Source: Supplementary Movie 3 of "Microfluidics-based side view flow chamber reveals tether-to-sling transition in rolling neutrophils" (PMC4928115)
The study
The authors perfuse neutrophils isolated from wild-type mouse bone marrow through silicone (PDMS) microchannels coated with P-selectin, and film cells rolling on the vertical side wall, so that the contact with the wall is seen in profile. Earlier work described two kinds of thin membrane structure on rolling neutrophils: tethers, tubes behind the cell anchored to the substrate, and slings, found in front of the cell.

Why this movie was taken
It is a side-view recording made to follow these structures over time. Single-panel confocal fluorescence, 63x objective, optical section about 2 µm, so structures outside that plane are not seen. Green is a fluorescent cell-surface label, probably a membrane dye (DiO or CellMask Green; which one is not stated for this movie). Wall shear stress in the study was about 6-10 dyn/cm². Recording was at about 10 frames per second; the printed clock runs from 0.0 to 6.2 s. Scale bar 8 µm. Flow direction is not marked in the frames, and whether the view follows the cell is not stated.

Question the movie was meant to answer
How do the thin membrane structures of a rolling neutrophil behave over time when seen from the side?

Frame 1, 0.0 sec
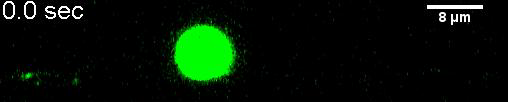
A mouse neutrophil is held at a P-selectin-coated wall while flow pushes it along. From other work, PSGL-1 on the tips of its microvilli binds P-selectin through bonds that form and break within a fraction of a second to seconds, so the cell rolls as new bonds form at the front of the contact and old ones fail at the rear. A loaded rear bond can pull the membrane off its cortex into a thin tether, which lengthens and shares the load. Slings, found ahead of the cell, are thought to begin as tethers that detach and are swung forward by flow. The side view lets us ask whether one becomes the other, and how each meets the wall.

At this moment the cell body is compact and nearly round, about 8 µm across, only slightly flattened on its lower side, where the wall probably lies. No tether or sling is resolved, though one could be too dim or outside the 2 µm section, and the saturated membrane label hides microvilli. Faint labelled specks lie about 14 to 21 µm to one side, near the level of the cell's base. They could be tether anchor points, membrane left by rolling cells, or stray dye; no continuous link to this cell is visible. Flow direction and rolling cannot be judged from one frame.

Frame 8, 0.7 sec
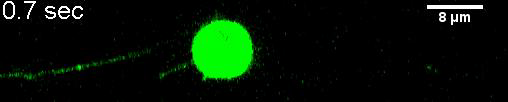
The neutrophil creeps forward along the wall, paying out membrane behind it as tethers that resist the flow. It advances about 2.6 µm in 0.7 s, away from the earlier specks, so those mark its rear and flow probably runs the other way. From 0.2 s a short tether is visible; its far end stays fixed as it lengthens from about 2.5 to 5 µm, as expected if wall-bound PSGL-1 pulls membrane from the cortex.

A much longer tether also emerges, reaching past the field edge. The speck I could not place sits where it bends near wall level, suggesting an attachment partway along it. It fades about 6 µm before the cell, probably leaving the optical section. Its gradual appearance probably reflects alignment with that plane, since the cell moves too little to have drawn it out now.

By 0.7 s the rear base forms a small point, possibly a third tether starting. No sling is resolved ahead, and translation alone does not prove rotation.

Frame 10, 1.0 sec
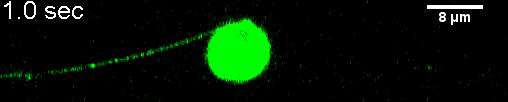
The neutrophil speeds up as contacts at its rear fail one after another. It advances about 2.3 µm in 0.3 s, roughly double its earlier pace. The larger step, about 1.4 µm by 0.9 s, comes as the pointed rear base lets go, while the short tether is still intact and stretched to about 6 µm. A faint speck stays at the wall where that point had been, so it was probably a wall-held contact that tore free or was drawn into a thread too thin to see.

By 1.0 s the short tether is gone too, with a further step of only about 0.9 µm. Its wall bonds probably failed and the membrane retracted, though it could have left the section.

The long tether is now traceable to the upper rear of the cell, which supports the idea that its missing stretch was out of plane. The bend stays fixed, supporting a wall attachment, while a bright bead on the tether moves about 2 µm, almost keeping pace with the cell. Lengthening therefore occurs mostly between bend and bead, perhaps by membrane sliding past the attachment.

A blunt bump appears on top at 1.0 s, origin unclear. No sling is resolved.

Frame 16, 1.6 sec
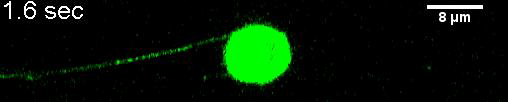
The neutrophil is now visibly rolling, and it has slowed while still tethered. The blunt bump on its top is carried forward and down to the upper front shoulder, turning about 40° as the cell advances roughly 2.7 µm in 0.6 s. A small label-poor patch shifts the same way. For a cell this size, that is close to rolling without slip, and it makes the bump a feature carried on the cell surface.

The long tether's junction does not follow this rotation but keeps its place at the upper rear. Probably tension keeps re-aligning it as membrane slides over the cortex. Its bend stays fixed while the bead advances about 3.5 µm, outpacing the cell, so lengthening still lies between bend and bead. The body also draws out along the flow, its long axis growing from about 9.2 to 9.6 µm, as expected for a cell pulled from behind, though a shift of the optical section could add to this.

The speck left where the rear of the base let go stays fixed and becomes clearer from about 1.3 s. By 1.6 s a faint strand links it to the cell, so it is probably the anchor of another short tether, which could help explain the slowing. No sling is resolved.

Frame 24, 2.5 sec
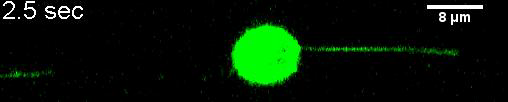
The neutrophil's long rear tether breaks and is thrown ahead of the cell as a sling, all within 0.1 s. At 1.7 s the tether between bend and cell is gone, and a thread about 21 µm long streams from the front. A stump reaching about 3 µm past the bend stays at wall level, supporting the wall attachment and suggesting that the membrane tube broke near there. The lost stretch was about 25 µm, so the thread probably recoiled before flow straightened it. The swing itself is not resolved. The body turns too little to have carried the root to the front, so the thread probably drapes around the cell or its root slid.

The cell lurches about 1 µm, then stays nearly still to 2.5 s. A point at its lower rear aims at the stationary speck, so a short tether probably took up the load. The sling lengthens to about 23 µm, probably by flow drag, its visible tip well above the wall.

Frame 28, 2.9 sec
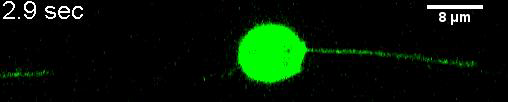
The neutrophil is creeping forward again on its short rear tether, and the sling ahead of it is starting to tip toward the wall. The body advances about 1 µm in 0.4 s, while the speck behind it stays fixed and a dim strand from the lower rear still points to it. The gap grows from about 4 to 5 µm, so this tether is probably being drawn out under load.

The sling's tip stays almost level until 2.8 s, then within 0.1 s its outer half bends down by about 1.5 µm and its tip runs forward by about 1.4 µm, faster than the cell. The tip is therefore still free, now roughly 2.5 µm above the cell's base. Its root drops far less, so rolling alone does not explain the bend; local flow or movement through the optical section may contribute. Visible length reaches about 24 µm, and the front is drawn to a point at the root, probably by drag on the sling. The abandoned stump does not move, which supports its wall attachment.

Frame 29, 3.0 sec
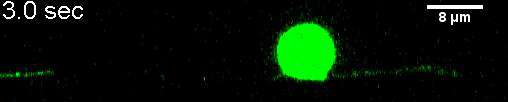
The neutrophil breaks away and rolls over the root of its own sling, bringing the sling down to the wall. The body jumps about 5 µm in 0.1 s, after advancing only about 1 µm in the previous 0.4 s. The speck behind stays put, about 10 µm from the cell, with no strand resolved between them. The short tether probably failed or detached, although a strand outside the section would look the same. The body springs back from about 9.7 µm long to 8.5 µm and becomes nearly round, which fits a stretched cell released from its tether.

The sling's root moves from mid-front to the lower front edge, a turn of roughly 50° that broadly fits rolling. The front point disappears and the base is flattened. The sling now lies near wall level, at the height of the abandoned stump, with a shallow arch farther out. Close apposition is likely, but bonding is not shown.

Visible sling length falls to about 18 µm, mostly because the cell advances toward its tip. The tip also appears about 2.5 µm farther back, against the flow, suggesting recoil or loss of its end from the section.

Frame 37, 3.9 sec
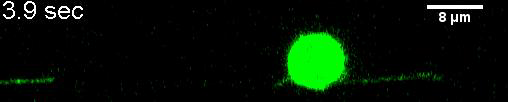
The neutrophil brakes after its jump and is nearly halted, while the sling ahead of it behaves as if the wall now holds it. The body advances about 1 µm by 3.3 s but only about 0.3 µm more by 3.9 s. From about 3.1 s a short strand joins its lower rear to a point that stays fixed as the cell moves off, probably a new tether taking up load. The pointed front edge of the base also stays almost in place while the body moves over it, as expected for rolling about a wall-bound contact.

The sling's visible tip drops back about 1.5 µm by 3.1 s, then by only about 0.7 µm more, while the cell's advance helps shorten the visible sling to about 14 µm. A free sling should be carried forward with its cell, so PSGL-1 along it has probably bound P-selectin. Slow recoil or loss from the optical section remains possible, and its outer part still rises slightly above the wall.

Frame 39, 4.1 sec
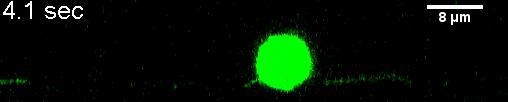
The neutrophil is stalled, held at the wall with its short rear tether and its sling essentially unchanged. The cell, the rear anchor point, the sling and the abandoned stump all shift back together by roughly 4 to 4.5 µm in 0.2 s. Wall-held structures cannot share such a move with the cell through rolling, so the chamber or the view was probably repositioned to keep the cell in the field; this is not backward rolling.

Relative to its rear anchor, the cell body moves less than about 0.3 µm, and the lower-front point of its base stays in place, so neither net rolling nor rotation is evident. The short tether therefore probably still shares the load with bonds beneath the cell.

The sling tip also keeps its distance from the cell. With the cell halted, this cannot tell a wall-bound sling from a free one aligned by flow, so binding remains probable. The stretch nearest the root is faint at 4.1 s, but this could be dimming or loss from the section, and detachment is not shown.

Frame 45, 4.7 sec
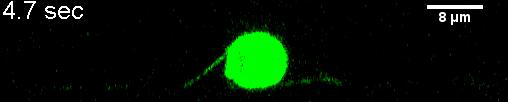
The stalled neutrophil breaks forward again, stretching its rear tether and rolling onto its sling, which the wall now appears to hold. Measured from the tether's wall anchor, because the view is still being shifted, the body advances about 5 µm. Roughly half of that is one jump between 4.2 and 4.3 s; it then nearly halts until 4.5 s before creeping on. The rear tether is intact throughout, so the jump was not caused by its loss. Bonds beneath the cell probably failed abruptly; in rolling neutrophils those at the rear of the contact carry the tension (PMC8230032). The tether then took up the load, drawn from about 2 to 7.5 µm, and the body lengthens again along the flow.

The tether's junction rises from the lower rear to just above mid-height, a turn of about 50° that broadly fits rolling. The former base point stays near the wall and becomes the lower rear corner, as expected for a contact the cell rolls over.

The sling tip stays within about 1 µm of its place relative to the anchor, and visible sling length halves to about 8 µm. This strengthens the case for wall binding, although loss of its end from the section could contribute. Its outer end arches down to the wall. The faint root stretch is visible again, so detachment is unlikely.

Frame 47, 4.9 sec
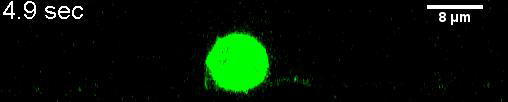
The neutrophil loses its rear tether and rolls on over its sling, whose visible tip still behaves as wall-held. At 4.8 s the stretched, roughly 7.5 µm tether still joins the cell to its anchor and was probably sharing the load; within the next 0.1 s it is gone from there. Anchor bonds probably failed or the membrane tube broke. Over the whole 0.2 s the body advances roughly 1.5 µm against wall-level specks, but because the view keeps shifting, how much of that followed the tether's loss is uncertain.

The surface corners and the label-poor patch turn by roughly 30°, so this advance includes rolling. Visible sling length falls from about 8 to 6 µm, as its tip hardly moves relative to the wall.

A short strand, about 3.5 µm long, now hangs almost vertically from mid-rear toward the wall. It could be the freed tether swept against the cell, possibly a sling beginning, or a new tether drawn from the former base contact. Its lower end lies about 6 to 7 µm ahead of the old anchor, so it is not simply the tether still in place.

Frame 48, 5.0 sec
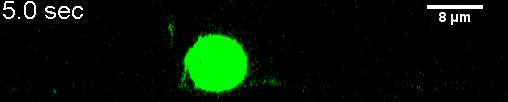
The neutrophil is held back again, and the short strand at its rear now behaves like a new tether while the sling stays put. Wall-level specks on both sides shift back together by about 3.4 µm as the view moves. The cell shifts by nearly the same amount, so it advances no more than about 0.4 µm. The lower end of the rear strand moves with the specks and the strand now slants rearward, favouring a wall-bound tether over the freed one swept against the cell. It probably shares the load with bonds beneath the cell.

The sling's visible tip also moves with the wall, again fitting wall binding.

A separate thread about 4 µm long appears behind the upper rear, well above the wall, with no link to the cell resolved. Smaller streaks of the same upright shape flashed past for single frames at 0.9, 1.8 and 4.0 s, clear of the cell, so drifting membrane debris is the likeliest reading. The old tether, freed and swung up by flow, would look similar, but nothing here shows that.

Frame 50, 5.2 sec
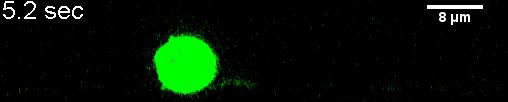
The neutrophil loses sight of its short rear tether yet stays almost halted, so bonds beneath the cell, perhaps helped by the sling, probably now carry most of the load. By 5.1 s the strand is gone, as the body advances about 0.6 µm against the wall-level specks, which shift back again as the view moves. It then gains little or nothing by 5.2 s. A broken tether under high load should release a larger jump, so this one either carried little force or left the optical section. The upper-rear bump and lower-rear corner keep their positions on the cell to within about 5°, so there is no clear rotation.

The sling's tip still shifts nearly with the wall, and its visible length stays about 5 to 5.5 µm. Its link to the lower front remains faint but present.

The separate thread is also gone by 5.1 s, and no second sling appears ahead, so nothing supports a second tether having swung forward.

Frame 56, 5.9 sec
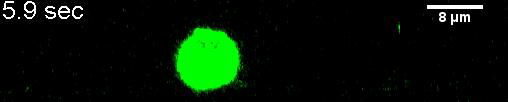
The neutrophil resumes rolling, moving over its sling until almost none of it shows ahead, while a new rear tether forms and is lost. The upper-rear bump passes over the top to the upper front, and the label-poor patch climbs, a turn of about 55°. From 5.4 s wall-level specks on both sides hold still, so the view has settled and the cell's advance of about 3.5 µm by 5.9 s is real; it broadly fits rolling with little slip. A new blunt point at mid-front, present by 5.4 s, is carried down toward the wall with the same rotation, so it is a fold of the cell surface that rolling brings toward the next contact.

From 5.6 s, a strand grows from the lower-rear corner, the former contact. Its far end stays fixed as it reaches about 2 µm by 5.8 s, as expected if wall-bound PSGL-1 pulls out membrane. By 5.9 s it is gone and the cell has jumped about 1.4 µm, so it probably failed under load.

The sling's visible tip stays within about 0.5 µm of one place on the wall from 5.4 to 5.7 s and falls back little afterwards, while visible length drops from about 5.5 to 1 µm. The cell is therefore overrunning a sling that behaves as wall-held, which could supply fresh bonds beneath it; fading of its end can account for little of the loss.

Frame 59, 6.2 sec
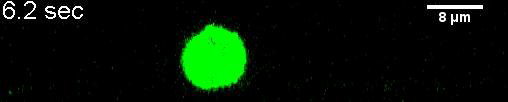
The neutrophil keeps rolling at a moderate pace, and the last trace of its sling disappears beneath its leading edge. Two blunt corners on its upper surface and the label-poor patch turn together by about 15°, while the body advances about 0.9 µm in 0.3 s, broadly rolling without slip. Wall-level specks behind and ahead of it hold still, so this is the cell's own advance.

The faint membrane at the lower front persists to 6.1 s but is barely distinguishable by 6.2 s, as the base becomes rounder. The cell has probably rolled over a wall-held sling, although loss from the section remains possible. No new tether is resolved, so bonds beneath the cell probably carry the load.

Across the movie, the evidence favours one long tether breaking, becoming a forward sling and later meeting the wall. Its PSGL-1–P-selectin bonds remain inferred, and no second conversion is confirmed.

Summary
A neutrophil rolling under flow keeps making P-selectin bonds at its leading contact and losing them at the rear, where loaded bonds draw membrane into tethers. From 0.2 s this mouse neutrophil pulled out a short tether, lost by 1.0 s, while a much longer one came into view behind it, apparently wall-attached partway along. At 1.7 s the long tether broke: a stump stayed at the wall and a thread of about 21 µm appeared ahead as a sling. The cell stalled, probably on another short tether, then jumped about 5 µm at 3.0 s, rounding up as it did so and bringing the sling's root to the lower front and the sling near the wall. It advanced in stops and jumps as further rear tethers stretched and disappeared (4.1–4.9 s, 5.6–5.9 s). The sling's tip stayed nearly fixed relative to the wall as the cell rolled toward it, until no sling showed by 6.2 s. PSGL-1 bonds and forces are inferred, since only membrane was labelled.

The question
The movie answers it partly. Tethers lengthen between the moving cell and a fixed wall point, then disappear, often as the cell jumps. One tether evidently became a sling: it spans the rear until 1.6 s, and at 1.7 s a stump and a forward thread replace it, although the swing falls between frames. The sling stays raised at 2.5 s, tips downward by 2.9 s and lies near the wall from 3.0 s. From 3.1 s its tip behaves as wall-held; this is clearest at 5.4–5.7 s, when the view is still and the tip stays within about 0.5 µm as the cell advances over it. Slings can also withdraw: in another recording from this study a sling's tip drew back about 5 µm in 1.6 s while its cell moved about 1 µm. Here the tip withdrew only about 0.7 µm during the stall of 3.1–3.9 s, so retraction explains little of the later shortening. Binding is not shown, and departure from the 2 µm section could explain some loss. This is one cell and one conversion.

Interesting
1. The long tether's root stayed at the upper rear while the body turned about 40° (1.0–1.6 s). Tether membrane may slide over the cortex. Moderately sure; out-of-plane geometry could mislead. Test: fast volumetric imaging with membrane and F-actin labels, with and without weakened membrane–cortex attachment.

2. The broken tether left a stump at the wall, still there at 4.2 s when it leaves the field. Tethers that break between anchor and cell are known to leave pieces called elongated neutrophil-derived structures (PMC8230032); this stump may be one, and later cells could perhaps use it. Sure of the stump, unsure of its function. Test: label PSGL-1, follow these remnants, and see whether following cells pause there, with PSGL-1 or P-selectin blocked.

3. Clear jumps accompanied tether loss at 3.0 and 5.9 s, as other work reports (PMC8230032), but strand loss at 5.1 s brought little movement, and a jump of about 2.7 µm at 4.3 s came with the tether intact. Bonds beneath the cell and tethers may therefore share load unequally. A sling lying ahead should not restrain the cell by tension until it has rolled past. Moderately sure. Test: cut single tethers or slings with a laser and measure displacement across many cells.

